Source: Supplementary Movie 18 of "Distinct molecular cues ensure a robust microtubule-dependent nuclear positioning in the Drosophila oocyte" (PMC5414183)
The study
The authors film dissected, cultured Drosophila egg chambers to ask how the oocyte nucleus is moved. Between stages 6 and 7 of oogenesis this nucleus travels from the posterior of the oocyte to its anterior margin, and microtubules are needed for this. The authors combine live imaging with laser ablation and genetic depletion.

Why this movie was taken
It is part of the description of Mud, the fly version of the microtubule-associated protein NuMA. The egg chamber carries Mud tagged with GFP; no depletion or drug is mentioned for this movie. There is one greyscale panel, in which brighter means more Mud-GFP. The caption says the signal is viewed around the nuclear envelope of the migrating nucleus. No second marker is mentioned, and the anterior-posterior direction is not labelled in the first and last frames. The printed clock runs from 0 to 380 min; the interval between images is not stated. Scale bar 10 µm.

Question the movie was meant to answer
Where is Mud around the oocyte nucleus, and does its distribution stay the same or change over time?

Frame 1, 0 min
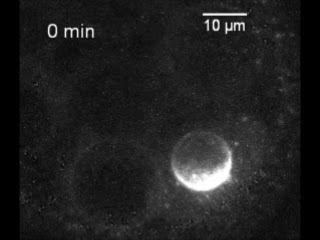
The oocyte is one of sixteen sister germline cells. The other fifteen, the nurse cells, feed it from its anterior side, and follicle cells wrap the whole cyst. Its nucleus sits centrally or toward the posterior before it moves to the anterior margin; its final position defines where Gurken signals to set the dorsal side. Earlier work showed that microtubules growing from centrosomes behind the nucleus can push it, and that Mud and microtubule nucleation sites are both enriched on its posterior hemisphere [PMC10814754]. Mud, like NuMA, binds microtubules and can link to dynein, so on the envelope it could organise microtubules or transmit force. With Mud-GFP as the only label, the movie asks whether that pattern stays fixed as the nucleus moves.

At the start, Mud is already strongly polarised: it encircles the round, roughly 13 µm oocyte nucleus as a thin rim but is concentrated in a broad cap over one side. The cap is saturated, so its true enrichment cannot be read. The larger, faintly rimmed dark disc beside it is probably a nurse cell nucleus, suggesting that strong Mud recruitment is specific to the oocyte. Centrosomes are unmarked here, but in a two-colour movie of this same egg chamber (Supplementary Movie 13) one cluster of the centriole protein Asl overlies the cap, so the Mud-rich side is also the centrosome side. One frame cannot show whether the nucleus is moving.

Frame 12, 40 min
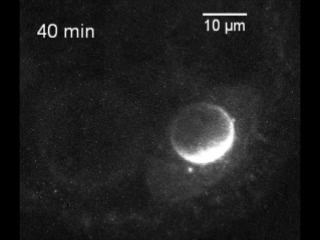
The oocyte nucleus travels about 6 µm away from its Mud-capped side, but the oocyte goes with it, so little of this is migration. The oocyte margin behind the cap moves about as far, leaving the cytoplasm there about 8 µm deep throughout, and the neighbouring nurse cell region shifts too, mostly in the first 20 minutes. The egg chamber is probably drifting and tilting while the nucleus keeps its place inside the oocyte. In other oocytes the nucleus oscillates around a central position before it migrates [PMC10814754].

Oocyte cytoplasm, now outlined by diffuse Mud, lies mainly behind and beside the cap, while little is visible between the opposite rim and the nurse cells. The cap therefore probably faces posterior and the nucleus already lies near the nurse-cell side.

Mud stays asymmetric: the cap turns roughly 15° up one flank, while the opposite rim stays faint. Mud may be redistributing, or the nucleus turning or tilting.

By 40 minutes a compact Mud focus lies 1–2 µm behind the cap. NuMA-family proteins gather at microtubule minus ends elsewhere, so this could be a microtubule-organising site, but the two-colour movie of this egg chamber shows no Asl there. The Asl cluster sits in the cap instead, so the focus is not the main centrosome cluster.

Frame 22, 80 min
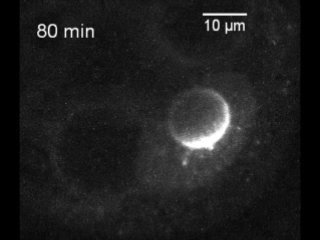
The oocyte nucleus makes at most a small advance while keeping its Mud cap on the side away from the nurse cells. Between 40 and 60 minutes it moves about 2 µm away from the compact Mud focus, which itself shifts about 1.5 µm aside within the oocyte, so their gap opens from about 1.5 to 4 µm. After that, nucleus, focus, oocyte outline and a neighbouring nurse cell nucleus shift together, which points to drift of the whole egg chamber rather than migration.

By 80 minutes the envelope beneath the cap looks flattened, perhaps slightly dented, beside a small Mud-rich bump. In the two-colour movie of this egg chamber the Asl cluster lies exactly on that bump, so it probably marks the centrosomes touching the envelope. This fits microtubules pressing there from the posterior side, although none are labelled. A faint Mud strand reaches from the separate focus toward the cap, but that focus lacks Asl and is not the centrosome cluster.

Mud's polarity therefore persists. The cap looks thinner, though saturation and focal depth prevent reading this as loss. A second dim-rimmed nurse cell nucleus opposite the cap strengthens the view that the cap faces posterior.

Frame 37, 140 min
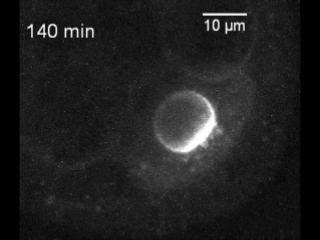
The oocyte nucleus begins to slide sideways within the oocyte, with Mud still concentrated on the side away from the nurse cells and the envelope under the cap now clearly flattened. The nucleus barely moves until 120 minutes, then shifts about 2 µm, mostly along the nurse-facing side rather than away from its cap, while the outer edge of the egg chamber moves less than 1 µm. This is probably the onset of migration, although the nurse cell nuclei change appearance enough to suggest some tilt or refocusing.

The cap turns by roughly 20° along the envelope. The Asl cluster in the two-colour movie of this egg chamber turns by a similar angle, so Mud and centrosomes shift together. Either the nucleus rotates with them or Mud follows changing microtubule contacts.

The separate Mud focus is gone by 100 minutes, replaced by fainter patches nearer the cap. At 120 minutes a bright spot overlies the inner edge of the cap; it carries no Asl, whereas the cluster lies just outside the envelope nearby. By 140 minutes several Mud-rich projections line the flattened side, and the Asl cluster sits among them. Centrosomal microtubules pressing there would fit; the other projections may be further Mud-bound microtubule ends or Mud-rich membrane.

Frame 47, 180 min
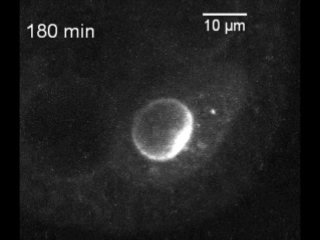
The oocyte nucleus migrates further sideways, with its Mud cap still facing away from the nurse cells. It moves about 5 µm in 40 minutes; the egg chamber outline drifts by about 2 µm, leaving roughly 3 µm of true movement, almost all parallel to the nurse-facing side. The cap is therefore posterior rather than directly trailing.

The rim outside the cap, faint and steady until now, starts to brighten, by nearly a third above background. Diffuse Mud in the oocyte stays level, so overall gain is unlikely; Mud may be spreading around, or being added to, the rest of the envelope, with focus a possible contributor.

A compact Mud focus with a fainter companion appears beside one end of the cap by 160 minutes; by 180 one focus remains and its gap from the envelope has widened from roughly 4 to 5 µm. It lies beyond the other end of the cap from the earlier focus, so it need not be the same body, and the two-colour movie of this egg chamber shows no Asl in it.

The cap becomes more compact but hardly turns, while its projections diminish. Its inner edge bulges into the nucleus, and the Asl cluster lies in this bulge in the two-colour movie. Centrosomes pressing into the envelope would fit, though a tilted envelope would look similar.

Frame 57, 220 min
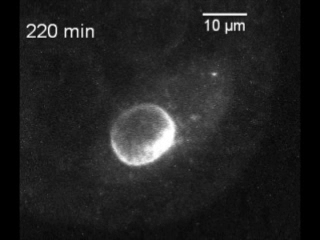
The oocyte nucleus keeps sliding sideways while its Mud cap faces away from the nurse cells. It shifts another 4–5 µm at a fairly even pace; allowing for drift of the egg chamber outline, about 3 µm of this is migration along the nurse-facing side.

The compact Mud focus parts from the nucleus: it moves toward the far end of the oocyte, faster before 200 minutes, and its gap from the envelope opens from about 5 to 14 µm. Since it carries no Asl in the two-colour movie of this egg chamber, its departure does not mean that centrosomes have left the nucleus; it could be a vesicle or a non-centrosomal cluster.

The cap changes angle little as the focus swings further round the nucleus, so its position does not track that body. At 200 minutes it spreads along a flattened side next to a small external Mud patch; by 220 it is thick and mottled, probably envelope tilted toward the viewer. The Asl cluster also fades in the two-colour movie at these times while staying over the capped region, which fits a changed focal plane. The rim outside the cap brightens again, by about a quarter above background, so Mud's polarity persists but becomes less exclusive.

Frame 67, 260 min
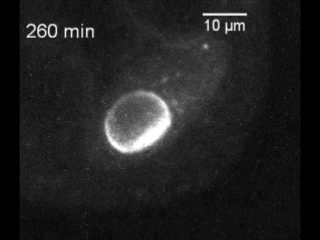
The oocyte nucleus makes little convincing progress, while its Mud cap resolves into a compact band along a flattened envelope. It shifts about 3 µm, but the egg chamber's outer edge and the oocyte margin move at least as far in a broadly similar direction, so drift could account for most or all of it.

By 240 minutes the mottled cap has become a straight-edged band, and by 260 the nucleus is D-shaped. This supports envelope tilt as the reason for the earlier thickness. In the two-colour movie of this egg chamber the Asl cluster is bright again and sits on the flat side, so pressure from centrosomal microtubules is a good candidate, though a nearby cell boundary could also flatten it.

The cap also turns roughly 15–25° further from the separate Mud focus, whose gap from the envelope widens from about 14 to 16 µm, mostly after 240 minutes. Fainter Mud patches persist between them; none shows Asl.

The outline of the egg chamber now makes the axis easier to judge. The cap faces the follicle layer round the closed end of the chamber, opposite the nurse cells, so it is on the posterior or posterolateral side. Most visible oocyte cytoplasm lies to one side of the nucleus, toward the focus: the nucleus has become off-centre along the oocyte's long axis.

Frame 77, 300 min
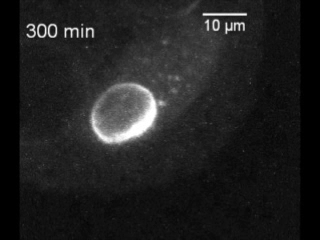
The oocyte nucleus resumes its sideways slide, keeping a strongly polarised Mud cap. It shifts about 2 µm away from the bulk of the oocyte by 280 minutes, then nearly 3 µm away from the cap. The egg chamber's outer edge moves comparably during the second step, so that part is probably drift; about 2.5 µm of movement along the nurse-facing side remains.

The compact distant focus reverses its earlier separation: its gap from the envelope narrows from about 16 to 12 µm as it dims, perhaps by leaving focus. Several smaller puncta gather near the flank, and by 300 minutes one brighter spot lies 1–2 µm from the envelope beside the cap's end. The two-colour movie of this egg chamber shows no Asl in the distant focus and only one Asl cluster, on the cap itself. The puncta are therefore more likely Mud-rich vesicles or non-centrosomal clusters than dispersed centrosomes.

The cap's orientation changes little, but its straight face becomes rounded with a slightly uneven inner edge, suggesting redistributed pressure or a different optical section. The rim outside the cap continues to brighten slowly and is now clear all the way round, so the asymmetry persists over a rising level of Mud.

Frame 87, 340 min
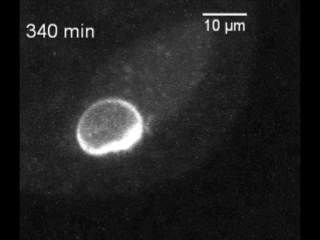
The oocyte nucleus slides on toward one end of the oocyte. It shifts about 4.5 µm over 40 minutes, away from the bulk of the oocyte cytoplasm, while the egg chamber edge drifts about 2 µm in a similar direction, so roughly 3 µm is migration. The nucleus now sits at the narrowing end of the visible cytoplasm, where the nurse-facing and lateral sides of the oocyte converge, with its cap still on the follicle-cell side. This fits a nucleus sliding along the anterior side to a corner, a common route in other oocytes, where the nucleus reaches a membrane first and then follows it [PMC10814754]. No membrane marker confirms contact.

Mud's polarity persists and the cap turns only slightly, but its rounded face becomes flattened and slightly notched after 320 minutes. In the two-colour movie of this egg chamber the Asl cluster lies in the notch, which supports local pressure from centrosomal microtubules. The rim outside the cap brightens a little more.

The bright Mud spot by the cap's end gives way to faint, frayed material about 1 µm from the envelope, while the more distant puncta fade. As the centrosome cluster remains at the cap, this need not mean that it is dispersing.

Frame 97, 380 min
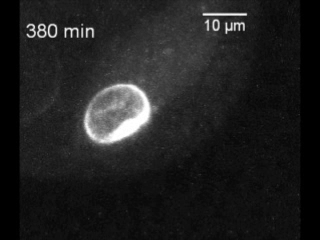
The oocyte nucleus makes no clear further progress toward the oocyte's end: it shifts about 3.5 µm over the interval, mostly after 360 minutes, but the egg chamber's outer edge moves at least as far. The faint rim of a nurse cell nucleus now appears roughly 6 µm away, on the side opposite most oocyte cytoplasm. This supports a position near the oocyte's anterior, although arrival at the anterior margin cannot be confirmed without a boundary marker.

The Mud cap straightens by 360 minutes, then turns back by about 20° and becomes a compact, lens-shaped thickening that bulges into the nucleus. In the two-colour movie of this egg chamber the Asl cluster sits in this bulge, so centrosomal microtubules could be indenting the envelope, though a tilted or folded envelope would look similar. A hazy Mud streak across the nuclear profile may likewise be an out-of-focus fold. Only a faint tuft remains beside the cap's end.

Mud also brightens around the rest of the envelope, by about a quarter above background in this interval. Across the movie Mud stays enriched on the centrosome side, but the opposite rim, nearly constant for the first two hours, has since roughly tripled. The distribution thus goes from a cap with a faint rim to a cap on a bright, complete ring. Whether this polarity drives migration cannot be judged from localisation alone.

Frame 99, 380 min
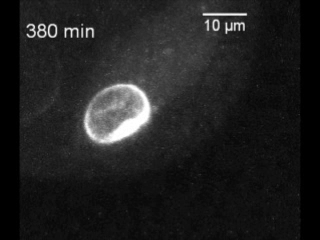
The oocyte nucleus and its Mud cap show no change here: the clock stays at 380 min and the same image is held, so no biological time passes. This stillness is therefore not evidence that the nucleus has docked or become anchored.

The last recorded state still answers the question in part. Mud now forms a bright, complete ring around the envelope but remains concentrated in one lens-shaped cap that bulges into the nucleus, facing the follicle cells rather than the nurse cells. Mud's asymmetry thus lasts through the recording, but it weakens in relative terms as the opposite rim brightens. In the two-colour movie of this egg chamber the Asl cluster stays with the cap throughout, so one possibility is that centrosomal microtubules, perhaps through dynein, hold or reshape it; Mud could equally help keep the centrosomes there. Rotation or tilt of the nucleus could produce some of the same changes in outline. Separating these would need a microtubule marker and a second, uniform envelope marker, filmed in three dimensions.

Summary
The oocyte nucleus must reach the anterior margin so that Gurken signals from the future dorsal side. In earlier work, microtubules growing from centrosomes behind the nucleus pushed it, and Mud and microtubule nucleation sites were both enriched on its posterior hemisphere [PMC10814754]. Mud binds microtubules and its relatives can link them to dynein, so it could help transmit or organise that force.

Mud already forms a cap on one side of a round nucleus at 0 min, facing away from the nurse cells. For two hours the nucleus moves mostly with the oocyte and egg chamber, and there is little net migration. From about 120 to 340 min it slides sideways, roughly 12 µm relative to the egg chamber outline with a pause around 220–260 min, along the nurse-facing side to the narrowing end of the oocyte. The envelope under the cap is flattened by 140 min, and at 380 min the cap bulges inward. A two-colour movie of this same egg chamber (Supplementary Movie 13) shows one cluster of the centriole protein Asl at the cap throughout. The separate Mud focus, which ends up about 14 µm away by 220 min, carries no Asl. Arrival at the anterior margin is not confirmed.

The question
Mud encircles the oocyte nucleus and is strongly enriched on the posterior, centrosome-facing side in every frame shown here (0, 140, 220, 340 and 380 min), so the polarity is stable. Its degree is not: the rim opposite the cap stays faint for the first 120 min, then brightens steadily to roughly three times that level above background by 380 min, while Mud in the oocyte cytoplasm does not rise. The pattern goes from a cap with a faint rim to a cap on a bright, complete ring. The cap also turns by roughly 30° between 0 and 140 min, later partly turns back, and goes from a broad crescent to a band and finally a lens. The cap is posterior rather than trailing, because most of the movement is sideways to it. Saturation, changing focus and the single marker prevent measuring the enrichment or fully separating Mud redistribution from nuclear rotation.

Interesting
First, Mud's cap and the centrosome cluster stay together for more than six hours, and the cluster lies in the notch at 340 min and the bulge at 380 min. Centrosomal microtubules may indent the envelope there. Confidence is moderate, because tilt can mimic a dent. Volumetric imaging with a microtubule marker, then centrosome ablation, would test whether Mud's cap depends on them.

Second, the rim outside the cap brightens once the sideways slide starts. Mud may spread from the cap or be newly recruited. Confidence is moderate: background and cytoplasm do not rise, but focus could contribute. Unsaturated imaging against a uniform envelope marker would measure it, and photobleaching the cap would reveal exchange.

Third, compact Mud foci without Asl appear in the oocyte, and one travels away from the nucleus. They may be vesicles or non-centrosomal microtubule-organising sites. I am fairly confident that they are not the main centrosome cluster, but not of what they are. Imaging Mud with microtubule minus-end and membrane markers would help.

